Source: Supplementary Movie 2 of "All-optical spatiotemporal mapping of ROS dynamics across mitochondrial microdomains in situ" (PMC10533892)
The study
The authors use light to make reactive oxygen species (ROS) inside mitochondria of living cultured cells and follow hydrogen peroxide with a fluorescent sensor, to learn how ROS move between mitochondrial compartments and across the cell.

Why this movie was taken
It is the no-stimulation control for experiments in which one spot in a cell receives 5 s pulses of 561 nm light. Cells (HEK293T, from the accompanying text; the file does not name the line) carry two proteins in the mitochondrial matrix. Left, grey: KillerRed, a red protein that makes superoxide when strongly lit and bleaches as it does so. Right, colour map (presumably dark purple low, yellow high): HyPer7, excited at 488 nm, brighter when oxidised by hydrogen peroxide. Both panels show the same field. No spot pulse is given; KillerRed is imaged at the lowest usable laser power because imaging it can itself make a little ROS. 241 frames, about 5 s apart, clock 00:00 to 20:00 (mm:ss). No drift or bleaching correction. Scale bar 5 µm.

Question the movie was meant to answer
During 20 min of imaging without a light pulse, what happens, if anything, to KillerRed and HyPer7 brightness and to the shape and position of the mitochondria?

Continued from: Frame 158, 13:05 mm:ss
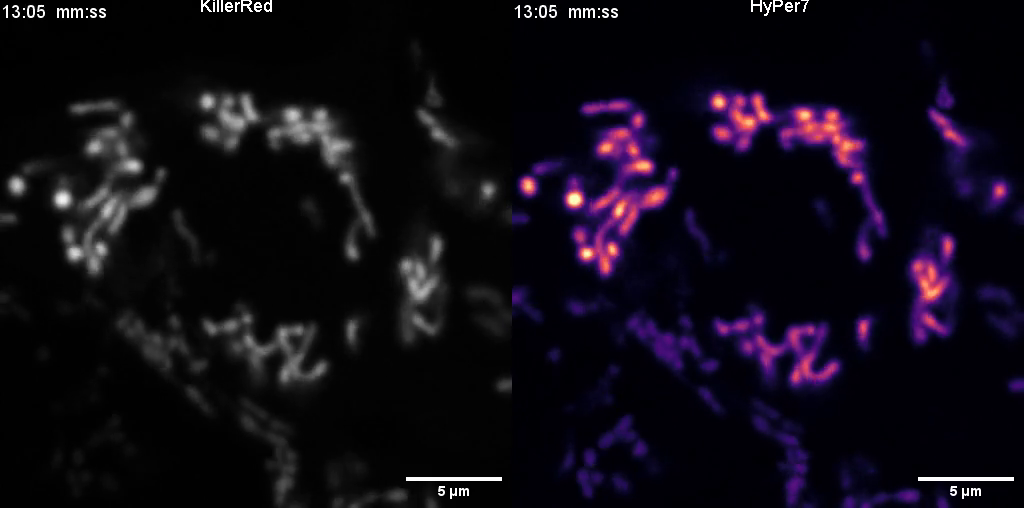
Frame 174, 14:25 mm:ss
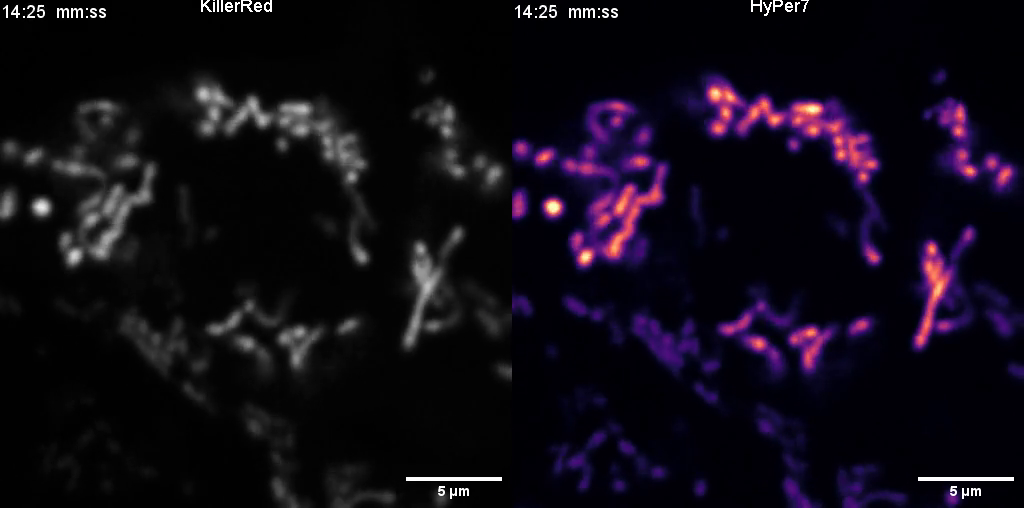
The mitochondria are being drawn into straight tubules and making brief contacts, again without an abrupt change in HyPer7. In the outer cluster across the nucleus from the left-hand group, one limb reaches outward by 13:30. By 14:25 it lines up with a rod at the opposite end, making a nearly straight structure about 6 µm long. Motor traction probably does the pulling, though two crossing tubules would look similar.

Beside the nucleus on the left, an arched tubule meets the thickened end below by 13:45 and closes a loop. By 14:25 the arch is gone and a gap has opened, so touch and release or fission is likelier than stable fusion, with focus possibly contributing. On the opposite nuclear edge, the strand separates from the cluster above at 13:30, then looks joined again by 14:00, which weakens the case for a new, stable connection. Below the nucleus, the zigzag opens into two angular groups.

The straightened rod and the intense bead are bright in both channels, so local peroxide need not be involved. KillerRed is now about 27% down relative to HyPer7, which stays near its starting level; bleaching explains most of that shift. General swelling is absent.

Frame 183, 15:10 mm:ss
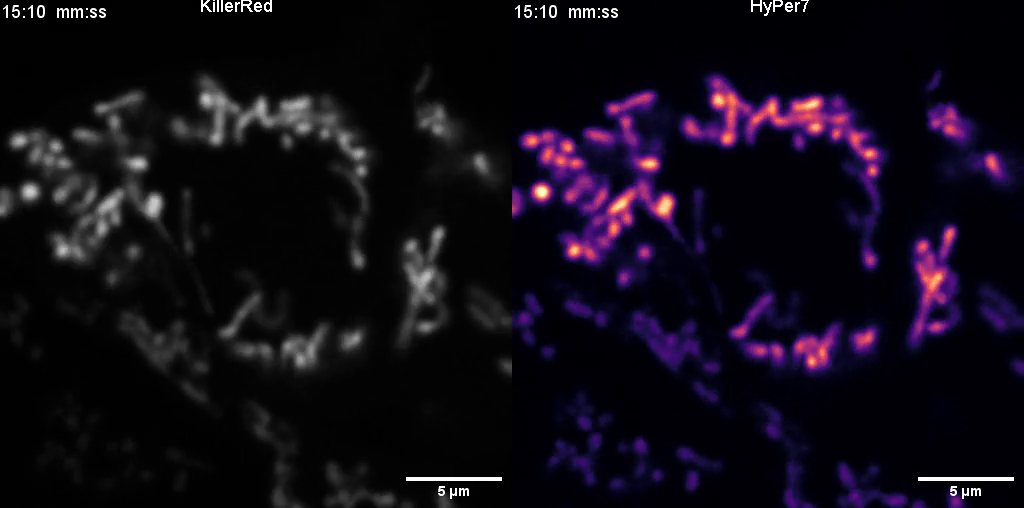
A mitochondrion left of the nucleus puts out a very thin tubule, the clearest case so far of a tip being pulled. The thread appears at its bent end by 14:45, is about 1.5 µm long at 14:50 and reaches roughly 5.5 µm by 15:10, advancing in one direction at about 0.2 µm/s. That steady speed and straightness strengthen the earlier suggestion of kinesin towing membrane along a microtubule, as KIF5B does in other cells [PMC7478960]; focus alone would hardly produce such steady growth. The parent's bent limb meanwhile shortens into a compact, bright bulb. A body rounds up when a tubule drags membrane from it in other cells [PMC10998583], and most of the matrix probably stays behind here, though tilt could contribute. The thread is dim in both KillerRed and HyPer7, so it probably holds little matrix rather than being more reduced.

In the outer cluster across the nucleus, the straight structure opens into a branching, crossed shape, which favours separate overlapping tubules over one continuous mitochondrion. The upper left-hand loop opens into a short rod, while more beads gather below it.

HyPer7 shows no abrupt rise and general swelling is absent. KillerRed is about 28% down relative to HyPer7, as slow bleaching would give.

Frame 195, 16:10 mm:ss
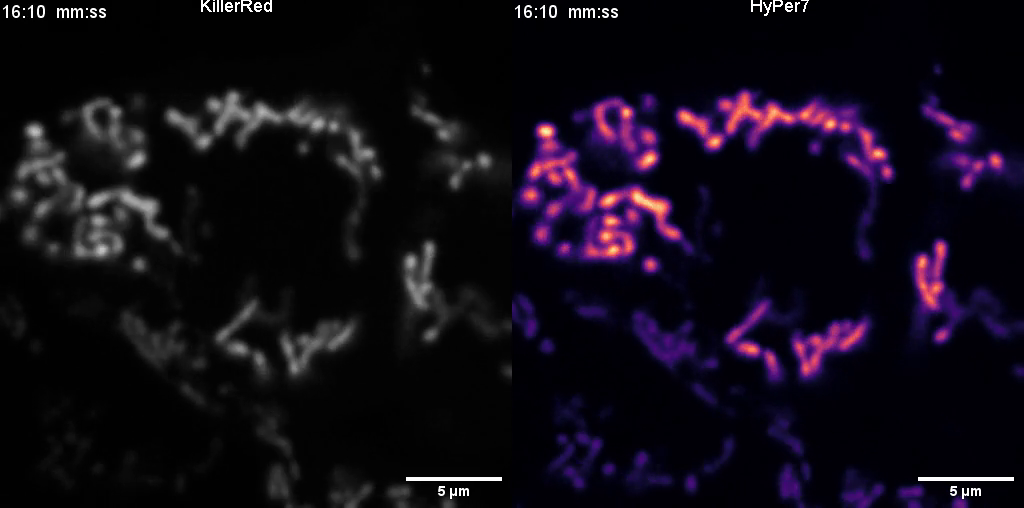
The mitochondrion left of the nucleus loses its towed thread, completing a cycle of traction and release. The thread passes 6 µm by 15:20, then gains only a little more and bows by 15:35, its tip close to the rod below the nucleus without visibly fusing. From 15:40 its visible tip jumps back about 2 µm in 5 s, then shortens more slowly until 16:10. Fast then slow recoil fits loss of motor grip on a stretched, viscous tube, with bowing perhaps an early loss of tension; in other cells such tubules either retract into the body or break off [PMC10998583]. Here the far end could also have broken off or left focus.

The bulb is most intense at 15:40, then spreads into a longer limb as the thread's base thickens. Both channels show this, so matrix flowing back along the tubule is likelier than a peroxide pulse that then clears.

Below the bulb, tubules pack into nested loops, while rods above curl into an arch. The intense left-hand bead fades in both channels, again favouring focus or shape change. HyPer7 shows no abrupt general rise and general swelling is absent, while KillerRed is about 32% down relative to HyPer7, consistent with slow bleaching.

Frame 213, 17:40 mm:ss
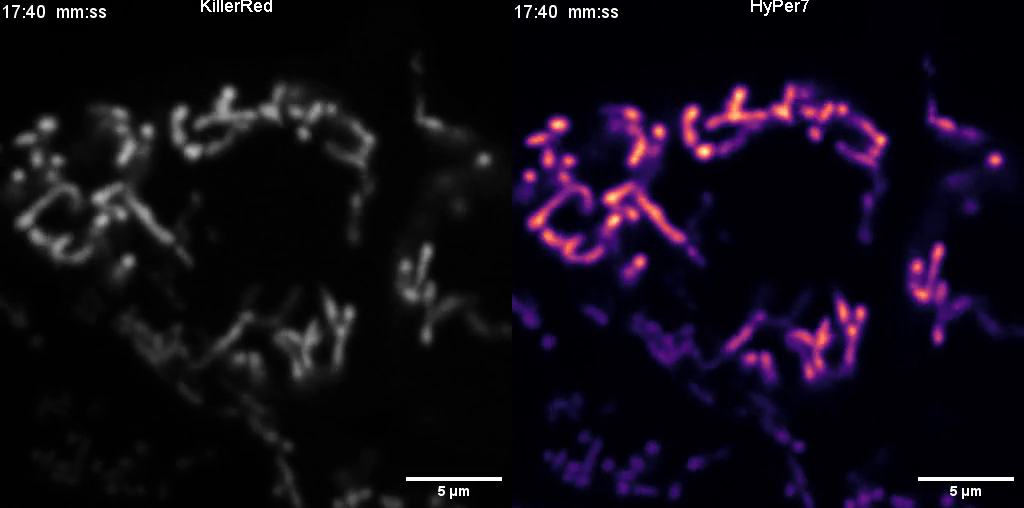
The mitochondria left of the nucleus unpack and straighten, with no matching change in HyPer7. The nested loops loosen into a small horseshoe and separate arcs by 16:55–17:10. By 17:25 these line up with a longer arc beside them, and by 17:40 they form an angular, open ring 3–4 µm across. End-to-end fusion could build such a chain, but its uneven brightness and partial gaps also fit neighbouring tubules that merely touch or overlap.

The limb that had towed the thread stays zigzag until 17:10, then pulls straight by 17:40, keeping a thin tip about 1 µm long. Recoil was therefore incomplete, and renewed traction at that tip probably took up the slack, though tilt may contribute.

At the upper nuclear edge, one end curls into a hook by 16:40 and a second tubule appears beneath it by 16:55, perhaps entering focus. Below the nucleus, rods swing upright into forks.

KillerRed and HyPer7 redistribute together from one frame to the next, but KillerRed has faded to about a third below its starting level relative to HyPer7. HyPer7 averages only 10–15% above its start, so bleaching explains most of the shift. General swelling is absent.

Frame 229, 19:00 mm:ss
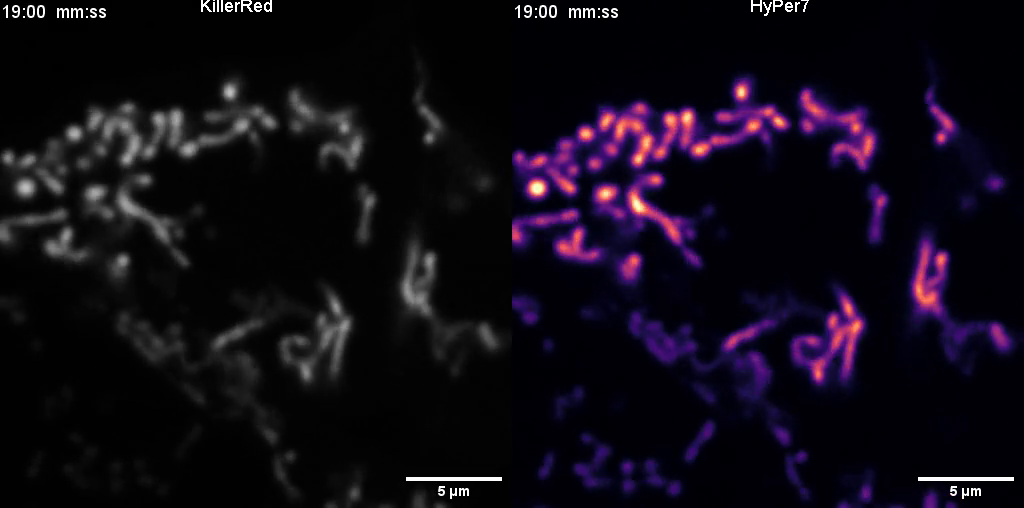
The mitochondria are separating and regrouping, and one offers a good fission candidate. At the upper nuclear edge, a short side branch lengthens outward by 18:20 and is parted from its tubule by 18:45; by 19:00 it is a round bead with a clear gap. Traction followed by Drp1-driven scission would fit, but a connection out of focus remains possible.

The angular ring on the left comes apart by 17:55: its upper arc slides outward and straightens into a rod, while the lower part tightens into a hook. Touching neighbours are therefore likelier than a fused chain. The limb that towed the thread keeps its thin tip, while its other end bends into a hook. Above it, beads and short rods accumulate, by fragmentation, tilt or movement into the plane.

Below the nucleus, one rod curls almost into a loop. An intense round mitochondrion appears on the left by 18:35, bright in both channels, so local peroxide need not be involved. HyPer7 averages only 10–15% above its start and general swelling is absent, while KillerRed is about 34% down relative to HyPer7, as continued bleaching would give.

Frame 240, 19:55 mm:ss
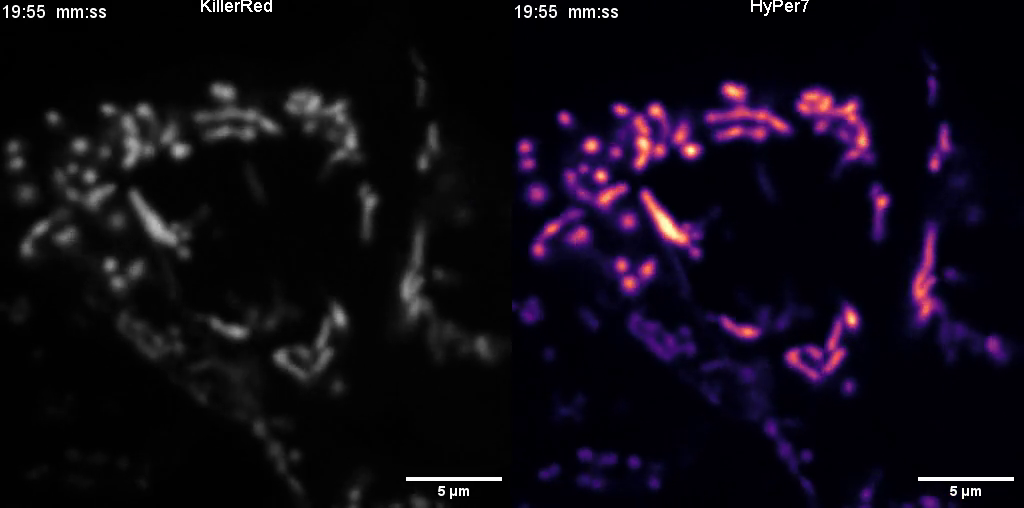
The mitochondrion left of the nucleus sends out a second towed thread, from a new site. At 19:05 a fine spur splits from the side of the limb near its bend, while the thin tip left by the first thread stays as a separate stub. The spur slides past that stub and reaches about 4 µm by 19:30–19:35, heading toward the rod below the nucleus, and lasts faintly to 19:55. Renewed motor traction fits well, and shows that the leftover tip was not reused. As the thread grows, the curled limb straightens and becomes a compact spindle. Its HyPer7 and KillerRed rise together, so packed matrix explains the brightness without local peroxide.

At the upper nuclear edge, the fission candidate lengthens into a short rod beside its former tubule without clearly rejoining, modestly supporting separation. On the left, rods give way to scattered beads, with about three in four pieces now rounded against about half at the start, and the intense one dims in both channels, through fragmentation, pearling or focus change.

As the recording nears its end, weak imaging light has produced no large HyPer7 rise and no general swelling. KillerRed, however, is about 36% down relative to HyPer7, so the imaging light does bleach it. The left-hand beading means mild remodelling by imaging cannot be excluded.

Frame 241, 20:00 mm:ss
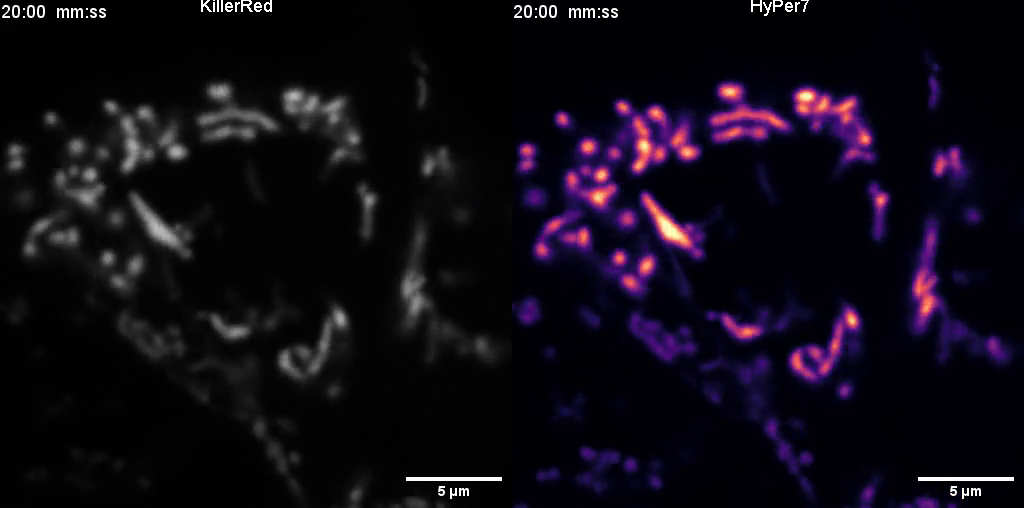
The mitochondria are still rearranging in the last 5 s, with no matching change in HyPer7. Below the nucleus, the angular group rounds into a curl that now looks continuous with the upright rod beside it. Fusion is possible, but so fast a join fits tubules swinging into contact or a link entering focus. Outside the opposite nuclear edge, two pieces lying nearly end to end come to lie side by side, as if folding. The second towed thread persists faintly beside its spindle, and the upper fission candidate stays separate from its tubule.

Over 20 min, then, mitochondria moved, stretched, recoiled and touched without a light pulse. HyPer7 ended within about 15% of its start and never stepped up, so peroxide production and removal probably stayed near balance, although a small drift cannot be excluded. KillerRed did bleach: it fell by roughly 30%, or about 37% relative to HyPer7 in the same mitochondria. It was therefore being excited all along and probably made a little superoxide. Such remodelling after a spot pulse would not by itself indicate ROS damage. The left-hand beads remain, so a mild imaging effect there is still possible.

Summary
Respiratory-chain superoxide becomes hydrogen peroxide in the matrix, and peroxiredoxins remove most of it. HyPer7 reports the balance, while motors, fission and fusion shape the mitochondria. Most of that machinery is known from other work; the movie shows only matrix fluorescence and organelle shape.

The mitochondria ringing the presumed nucleus moved throughout, at a pace that did not change. Left of it, a spike extended by 03:00 and drew back by 04:00. A spindle appeared to separate from the upper bundle by 06:25. A dot and rod became one tubule by about 09:50, which parted around 12:30. A thread grew to about 5.5 µm by 15:10 and recoiled by 16:10; a second grew from 19:05, from a different site on the same limb. A possible fission occurred near 18:45. Many contacts separated again, so lasting fusion was not established. Left-hand mitochondria were more beaded at the end. Bright spots generally appeared in both KillerRed and HyPer7, favouring matrix geometry or focus over local peroxide bursts. Meanwhile KillerRed faded slowly but HyPer7 did not.

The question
The movie answers most of it. For shape and position, without a pulse, mitochondria moved, bent, stretched and regrouped, as 00:00, 05:05, 10:25, 15:10 and 20:00 show, and tubules stayed about 0.5 µm wide, without general swelling. For brightness, KillerRed fell by roughly 30%; relative to HyPer7 in the same mitochondria it was about 19% down at 10:25 and 37% down at 20:00. The fall occurred in all regions of the main cell and at dim and bright levels alike, so focus does not explain it; bleaching by the imaging light does. HyPer7 averaged 10–15% brighter over visible mitochondria by the end, but its total signal was unchanged, so a small rise cannot be told from focus and shape. There was no step like the one in the paper's pulse movie, where KillerRed in the struck cell halves and HyPer7 jumps at the pulse. Single-wavelength excitation leaves absolute oxidation unknown. The control is therefore not light-free: bleached KillerRed probably made some superoxide. More cells would be needed, and one movie cannot separate imaging effects from normal behaviour, including the left-hand beading.

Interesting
1. A mitochondrion left of the nucleus put out a thin thread at about 0.2 µm/s (14:50–15:10), lost it, then formed another from its side near the bend (19:05–19:35) while the first tip remained as a stub. Motors may take hold at several sites on one mitochondrion. In other cells KIF5B drives such tubules [PMC7478960], and they retract or break off [PMC10998583]. I am fairly confident of traction, less so of the motor. Label microtubules and KIF5B, then deplete KIF5B or add nocodazole.

2. Intense round mitochondria appeared on the left, three by 10:25, and about three in four left-hand pieces were rounded at 20:00, against about half at the start. These could be fragments, pearled tubules, tubules seen end-on or a mild light response, the last more plausible now that KillerRed is known to bleach. Confidence in the cause is low. Compare fast three-dimensional imaging across light doses, with Drp1 and membrane-potential markers, and include cells without KillerRed.

3. Mitochondria often touched and then parted, as when the ring came apart by 17:55. Contacts may be mostly mechanical, or brief fusions followed by fission, as described in other cells [PMC3359327], which photoactivatable matrix GFP would reveal by content transfer. I am moderately sure of the separations, but not of whether contents mixed. Mitofusin or OPA1 loss would test whether fusion proteins are needed.

